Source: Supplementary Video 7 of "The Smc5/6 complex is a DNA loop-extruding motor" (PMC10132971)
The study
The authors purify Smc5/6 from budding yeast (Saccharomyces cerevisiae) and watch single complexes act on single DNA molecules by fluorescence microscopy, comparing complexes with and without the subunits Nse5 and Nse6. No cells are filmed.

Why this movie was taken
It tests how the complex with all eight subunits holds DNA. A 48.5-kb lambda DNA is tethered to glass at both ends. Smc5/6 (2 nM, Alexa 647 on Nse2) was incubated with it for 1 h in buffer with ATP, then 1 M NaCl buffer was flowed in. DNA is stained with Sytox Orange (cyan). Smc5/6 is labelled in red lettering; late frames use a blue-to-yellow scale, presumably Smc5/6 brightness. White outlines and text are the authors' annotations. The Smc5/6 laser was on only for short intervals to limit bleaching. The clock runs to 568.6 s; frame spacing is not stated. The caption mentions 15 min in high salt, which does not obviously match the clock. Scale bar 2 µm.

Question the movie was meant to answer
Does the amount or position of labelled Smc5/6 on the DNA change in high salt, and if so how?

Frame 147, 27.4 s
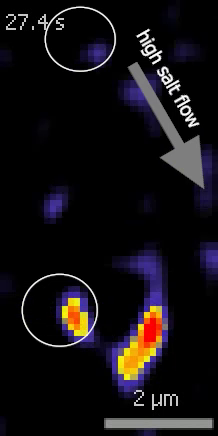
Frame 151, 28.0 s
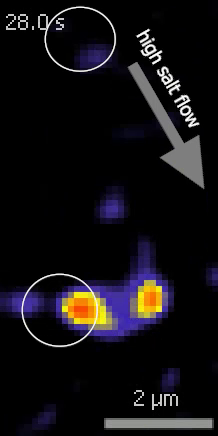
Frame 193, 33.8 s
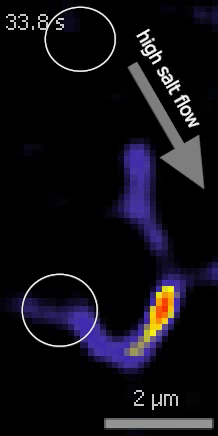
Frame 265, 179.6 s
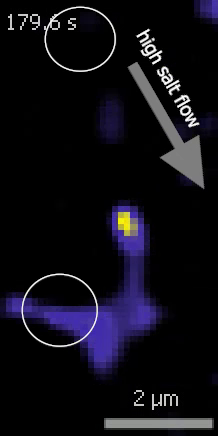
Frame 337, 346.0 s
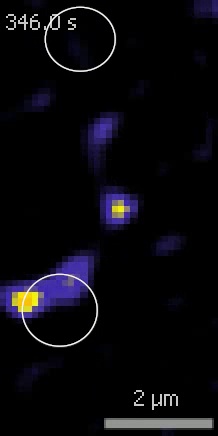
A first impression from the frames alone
The spot beyond the lower anchor may be the real lower tether, uncovered after salt. Seen: from about 28 s a stationary Smc5/6 spot lies outside the lower circle, on its upstream side. At 32.2, 177.2, 179.6, 184.0 and 186.2 s the lower arm runs continuously from this spot through the circle and then downstream. At 17-20 s the arm seemed to start inside the circle. Before flow, the lower tip of the DNA shifts by roughly 0.3 µm between 0.0 and 2.2 s, which is odd for a fixed anchor. Established: drag should not push tethered DNA upstream of its own anchor. Inference: my earlier reading, that mobile complexes were captured by the glass there, fits this geometry poorly. The tether may sit at the spot. The circled position may have been a temporary contact, such as Smc5/6 holding DNA to glass or gathering the last stretch of DNA, which salt loosened. Rings could then have slid up to the true end.

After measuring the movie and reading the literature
DNA arm swings from a new spot
In one filmed DNA strand washed with salt, a protein spot appears about 0.7 µm from the apparent lower anchor and the DNA's lower arm later seems to swing from it, but whether this is a fresh contact with the glass or the strand's true tie-point cannot be told from the movie.

What cannot be tested comes first: no Sytox image follows the salt, and from frame 340 opaque patches cover both stationary foci. Where the DNA truly ends therefore stays open. Everything below concerns one molecule.

A lambda DNA carrying Smc5/6 at both ends is hit with 1 M NaCl flow. The first reader noticed a weak Smc5/6 focus beyond the circled lower anchor and suggested that it is the real tether.

The focus is real. It passes threshold in 3 of 44 salt images before frame 136 and in 81 of 81 in frames 219-333, appears at about 26 s, and brightens while control boxes stay dark. It lies about 0.7 µm from the circle centre, less than 0.5 µm of it upstream.

The arm joins the focus in about 57 of 121 images after frame 160, and in none of 44 before 136. In the 3 unique images at 345.8-346.2 s, the arm over the old anchor has moved from y 306-317 to 275-287 while the focus stays put. This suggests that the visible arm then hinges at the focus. Three images are few, the steadiness of the focus is partly built into that measure, and the 29-37 s window does not separate the two pivots.

The original tether is not established. In frames 3-6 Sytox shows 40-109 units per column toward the focus against about 1,340 expected for a taut bridge, and early in salt the arm ends steadily near (62-63, 326-336). Against this, frames 7-22 carry 650-1,160 units there. I attribute that to blur and wobble of the main DNA, but it weakens the argument. A second focus forms mid-arm in the same period, off the pre-salt DNA line, so new contacts with the glass probably occur. A new contact near the lower end is my preferred reading at 45%, the reader's at 30%; a neighbouring DNA or joining by denoising make up the rest.

At 567-568 s a mobile complex stops beside the lower patch, but its visible part is as near the old circle as the focus, so it decides nothing. The tip shift before flow is wobble that reverses.

The paper reports redistribution and dissociation in salt, and mentions neither the focus nor a moved hinge. The nearest opened work shows Smc5/6 mobile in salt and pushed to barriers on double-tethered DNA. What is left as new is one apparent hinge shift, unrepeated, most likely a surface effect.

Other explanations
1. The spot is the original tether and the circled site a salt-labile contact (first reader). About 30%. For: the swing at 346 s (3 images); protein build-up as at a barrier; flow drag could keep the end dark at first, since PMC9756111 reports flow pushing Smc5/6 to the downstream barrier. Against: no bridge in frames 3-6, though subtraction, denoising or clipping could hide one; the arm ends steadily in or just below the circle for the first 9 s of salt.
Ambiguous: at 567-568 s one mobile complex stops beside the patch over the spot. Its profile is nearly flat (0.35-0.31) from the patch edge for about 15 px, and in frames 566 and 570 the visible part lies around x 58-60, as near the old circle as the spot.
2. End of a neighbouring DNA, or protein on glass touched by the arm. About 15%. For: a faint DNA object at the left edge near (5,318) brightens in frames 15-22; the joined arm's left end reaches x 10-12, past the spot centre. Against: at flow stop the arm swings from the spot.
3. Denoising joins separate blobs. About 10%. Fig. 2 snapshots were Noise2Void-processed; whether this movie was is not stated. For: joined in only about half of images. Against: the steady spot and the mean arm positions.

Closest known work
Nearest, PMC9756111 (opened): Smc5/6 on double-tethered DNA diffuses faster in salt and is pushed by flow to the downstream barrier without dissociating. Same: salt-mobile Smc5/6 collecting at a barrier. Different: up to 250 mM NaCl; no change of anchor or hinge in the passages read. Left as new: only that one arm's apparent hinge moves about 0.7 µm during a salt wash.
PMC10132984 (opened): cohesin diffusing on doubly tethered DNA; no anchor shift in the passages read.
PMC10191858 (opened): salt-stable plasmid entrapment in bulk; no tethers.
PMC5167347 (not opened, search only): cohesin diffusing rapidly on DNA.
Searches for protein-mediated or nonspecific anchor shifts found no match. Sticking of DNA and protein to imperfectly passivated glass is established knowledge.

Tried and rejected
Leftward stage drift: rejected by two references. Constant glass-bound dye: disfavoured, as signal rises 0.14 to 0.28 (0.52 in one image) and varies weakly opposite to the arm (r = -0.33). Red/cyan misregistration: spot and earlier blob are in the same channel, and offsets at the two DNA ends are under 0.15 µm and of opposite sign along the axis. Pre-flow tip shift as support for a false anchor: rejected, it wobbles back. Duplicate frames: 258 near-identical steps; salt-window statistics use mainly unique frames, except that the 346 s rows of a check repeat 3 images. Spot after flow stop: not measurable, patched over. Video 5 parks Smc5/6 at or just outside the visible DNA end, by much less than 0.7 µm by eye. Foot stability in Videos 1 and 3 was looked at but not measured.

